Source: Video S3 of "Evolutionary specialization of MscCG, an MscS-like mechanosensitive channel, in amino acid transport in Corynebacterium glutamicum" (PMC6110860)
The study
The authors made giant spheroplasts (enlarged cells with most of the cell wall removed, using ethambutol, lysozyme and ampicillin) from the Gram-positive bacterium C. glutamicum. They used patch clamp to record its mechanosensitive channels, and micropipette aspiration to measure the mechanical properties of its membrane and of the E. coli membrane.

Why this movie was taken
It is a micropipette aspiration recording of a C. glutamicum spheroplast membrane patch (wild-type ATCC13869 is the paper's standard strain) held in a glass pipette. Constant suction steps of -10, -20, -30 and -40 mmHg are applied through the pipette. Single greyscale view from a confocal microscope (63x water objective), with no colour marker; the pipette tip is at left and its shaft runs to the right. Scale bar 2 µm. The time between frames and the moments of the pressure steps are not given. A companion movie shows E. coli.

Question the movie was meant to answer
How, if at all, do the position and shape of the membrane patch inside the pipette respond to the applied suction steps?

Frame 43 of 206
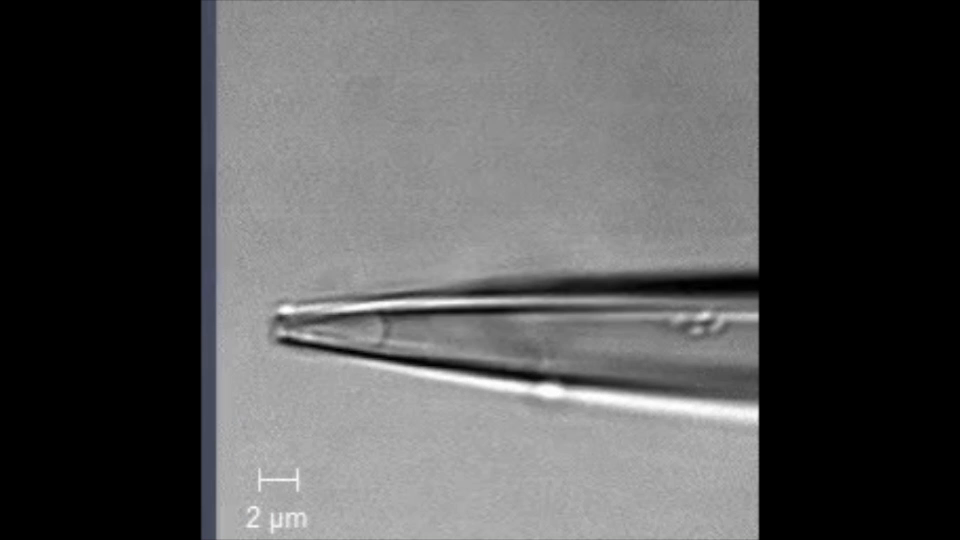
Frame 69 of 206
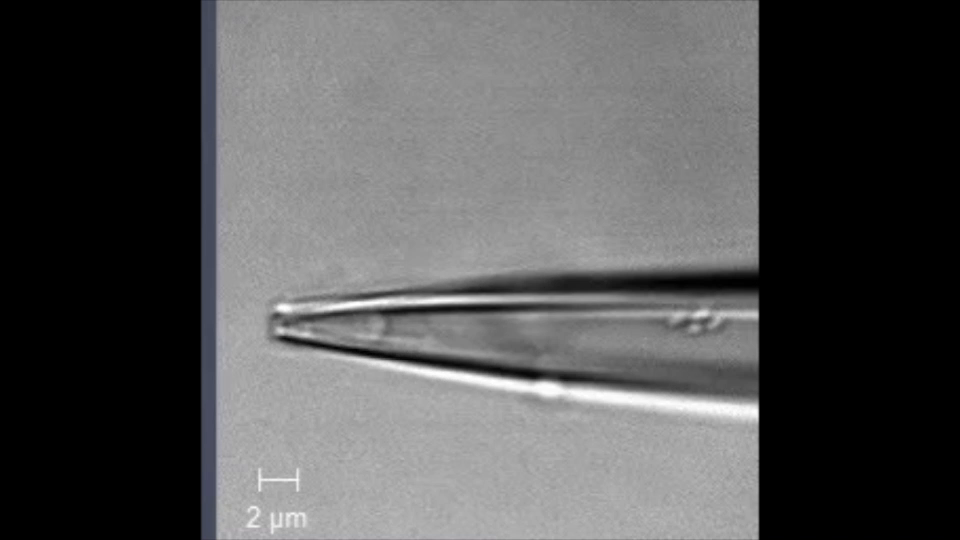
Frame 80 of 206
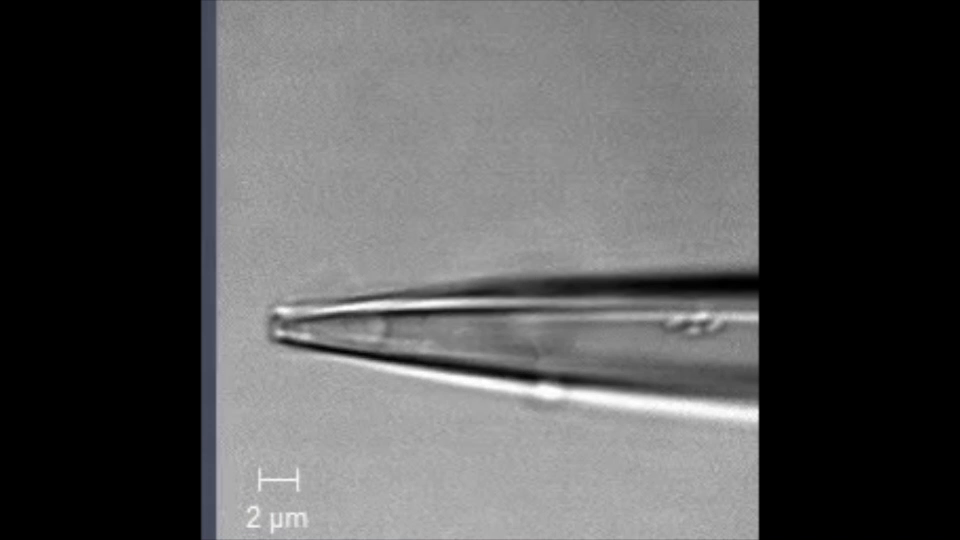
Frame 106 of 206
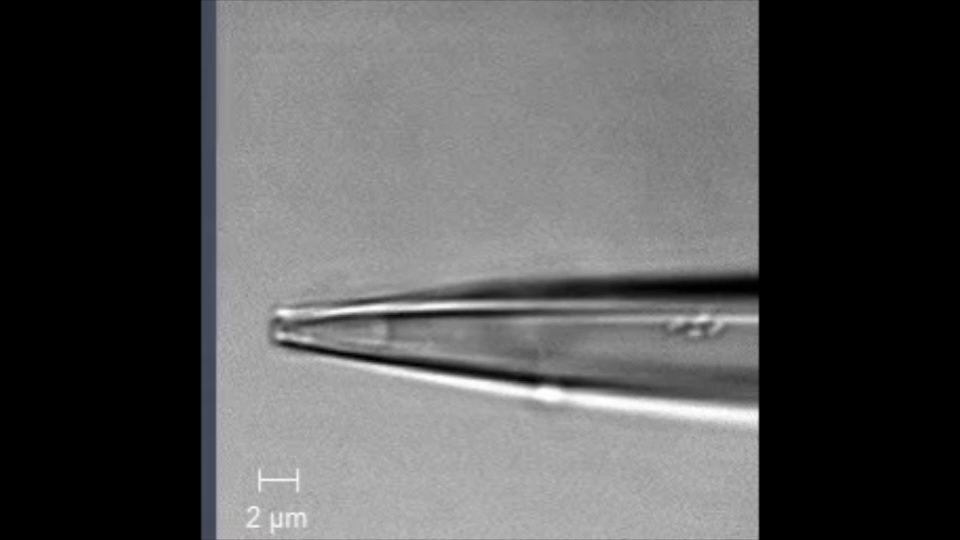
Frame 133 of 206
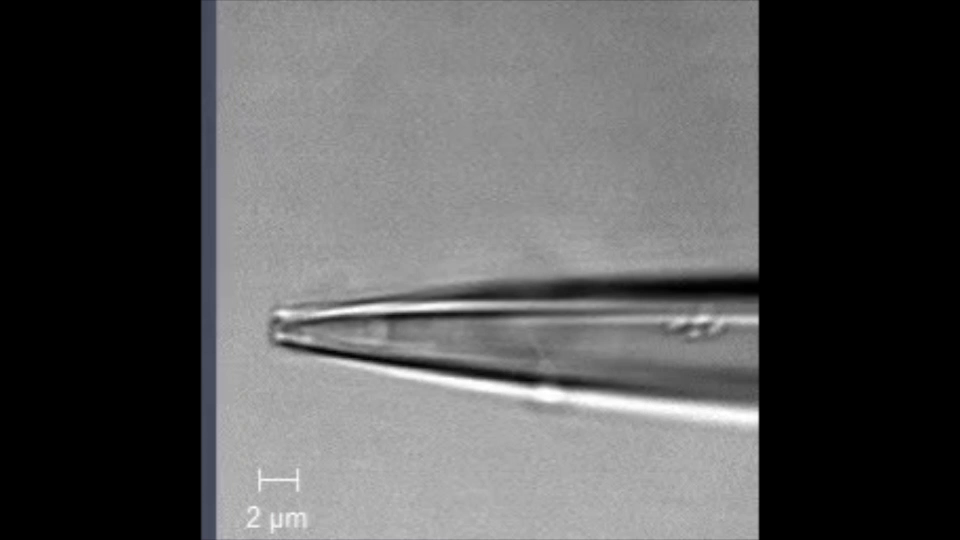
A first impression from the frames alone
The patch stops after its jump in a widening pipette, where constant adhesion alone should let it run on. Seen: the patch moves about 2.4 µm between frames 36 and 37 into a visibly wider lumen, then holds as a shallow dome with only about 0.25 µm of later creep. Established: at fixed pressure, Laplace tension grows with radius, so a fully formed dome in a wider lumen carries more tension. Inference: a rim held by one uniform slip threshold should become easier to move as it goes deeper, so slip should run away rather than arrest. Something else must rise with displacement: exhausted folds or glass-lining lipid, stretched membrane back toward the tip, residual wall material, stronger local adhesion, or flatter curvature that limits the load. The large return at frame 191 favours an elastic or supply-limited element over friction alone. The notes explain the stop by adhesion plus tension but do not address the effect of the taper.

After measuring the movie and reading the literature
Bacterial membrane patch jumps under suction, then stops
In one recording, a small piece of bacterial membrane sucked into a widening glass tube jumped inwards once and then barely moved as suction rose; running out of slack membrane is the likeliest reason, but this was not tested.

In one recording, a dome of C. glutamicum membrane sits about 3 µm inside a conical pipette. Between frames 36 and 37 it jumps about 2.3 µm, to about 5.5 µm, where the lumen is some 40% wider, and stays near there for over 150 frames. The first reader's observation holds, with one correction: the later motion is not steady creep. The front gains about 0.3 µm by frames 106-120 and loses it again by frame 190. Static structure moves far less, though focus also changes. At frame 191 the patch moves back, by about 1.9 µm on its upper edge but possibly as little as 0.7 µm.

What was not tested comes first. Membrane supply was not measured, the movie carries no pressure trace, and I could fit no reliable dome tension. Cause is therefore inferred.

The first reader argued that constant adhesion should let the patch run away in a widening tube. That is true only if resistance sits in a line at the rim. If membrane lines the glass, the gripping sleeve grows with depth, and the shear it must bear falls slightly, from about 236 to 210 Pa. A stop at fixed suction is not paradoxical. Dome flatness is no escape either, since the axial pull depends on pressure and lumen radius.

The stronger argument is pressure. Fig. 4A places the jump at 0 to -10 mmHg and shows nearly the same depth later. If those labels apply, load rose about fourfold with little travel, and the patch then recoiled. Uniform friction predicts neither.

Exhausted slack membrane is my leading reading, at about 45%. In S2, an attached spheroplast feeds membrane up the glass while it shrinks. But in S1, also cell-attached, the dome stays put: one of two. Fig. 4B also shows strain rising by another 0.2-0.3 after the first step in three of three C. glutamicum patches, so the patches stiffen and do not stop dead. The retreat after frame 120 fits a leak or focus drift as well. Residual wall, a stiffening envelope and a local coating remain open.

The paper plots the consequence without discussing it in the passages I read: the first point already has strain 0.2-0.5 in three of three patches, more than a bilayer can stretch, and the later slope is used as elasticity. Creep and lipid flow into patches are known in myotubes, and theory on gigaseal creep exists that I did not open. What is left is one new case of a known kind.

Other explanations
1. One uniform slip threshold in a line at the rim (about 4%). The axial wall load is PR/2 by force balance; it rises about 1.5-fold with the jump, and about fourfold again if Fig. 4A pressures hold, yet the front stays. Against it.
2. Uniform friction spread over a lengthening sleeve (about 10%). For: sleeve area grows from 10.9 to 25.8 µm², so needed shear at -10 mmHg falls from 236 to 210 Pa despite the taper; uniform adhesion can therefore stop in a cone, marginally, so the first reader's premise is too strong. Against: about 835 Pa at -40 mmHg on nearly the same sleeve, and friction alone gives no return.
3. Flat dome limiting the load (about 3%). Flatness changes Laplace tension, not PR/2.
4. Local glass constriction or coating (about 7%). No narrowing seen; an invisible coating is untested.
5. Pressure not as stated, or leaking after the jump (about 13%). Only one clear onset and one clear return are visible, not four steps, and the retreat after about frame 120 fits a leak or focus drift. Against: caption and Fig. 4A say steps were applied.
6. Residual wall or a strain-stiffening envelope (about 18%). Fits the continued rise in Fig. 4B and the recoil. Cannot be separated from supply exhaustion here; the free flow in S2 disfavours wall as a general limit, S1 does not.

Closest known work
Nearest opened on the phenomenon: PMC3758351 (opened, passages). Myotube patches creep and do not return to baseline; dome area change is ascribed to seal peeling and lipid flow into the dome. Same: patch advance by recruitment, partial recovery. Differs: animal cells with cytoskeleton, no single micrometre jump followed by a hold in a cone.
PMC6110860 (source, opened): same recording in Fig. 4A and strain offset in 4B; arrest not explained.
PMC9861469 (opened, passages): same group and assay on excised liposome patches; PG membranes advance more; no account of arrest in those passages.
PMC4812420 (opened, passages): glass adhesion in patch mechanics; cites Ursell 2011 (bilayer in a pipette with adhesion) and Slavchov 2014 (gigaseal creep), the nearest theory by title, neither opened, so the theory may already cover the arrest.
PMC9882092 (opened, passages): quotes basal adhesion tension of 0.5-4 mN/m; no arrest.
Left as new: only one case, jump then hold then recoil in a bacterial patch in a cone.

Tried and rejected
Dome curvature for tension per step: unstable, dropped. Assigning four pressure steps in S3: only the jump and the return are clear. First E. coli kymograph sampled the wall and was redone; tip matching fails after about frame 208, so its release was not measured. Constriction test: negative, with a poor pre-jump fit near the tip. S1 and S2 were judged from stills and not tracked. My first draft gave supply limitation 65% and left out S1 and the continued strain rise in Fig. 4B; both speak against it, so it is lowered.

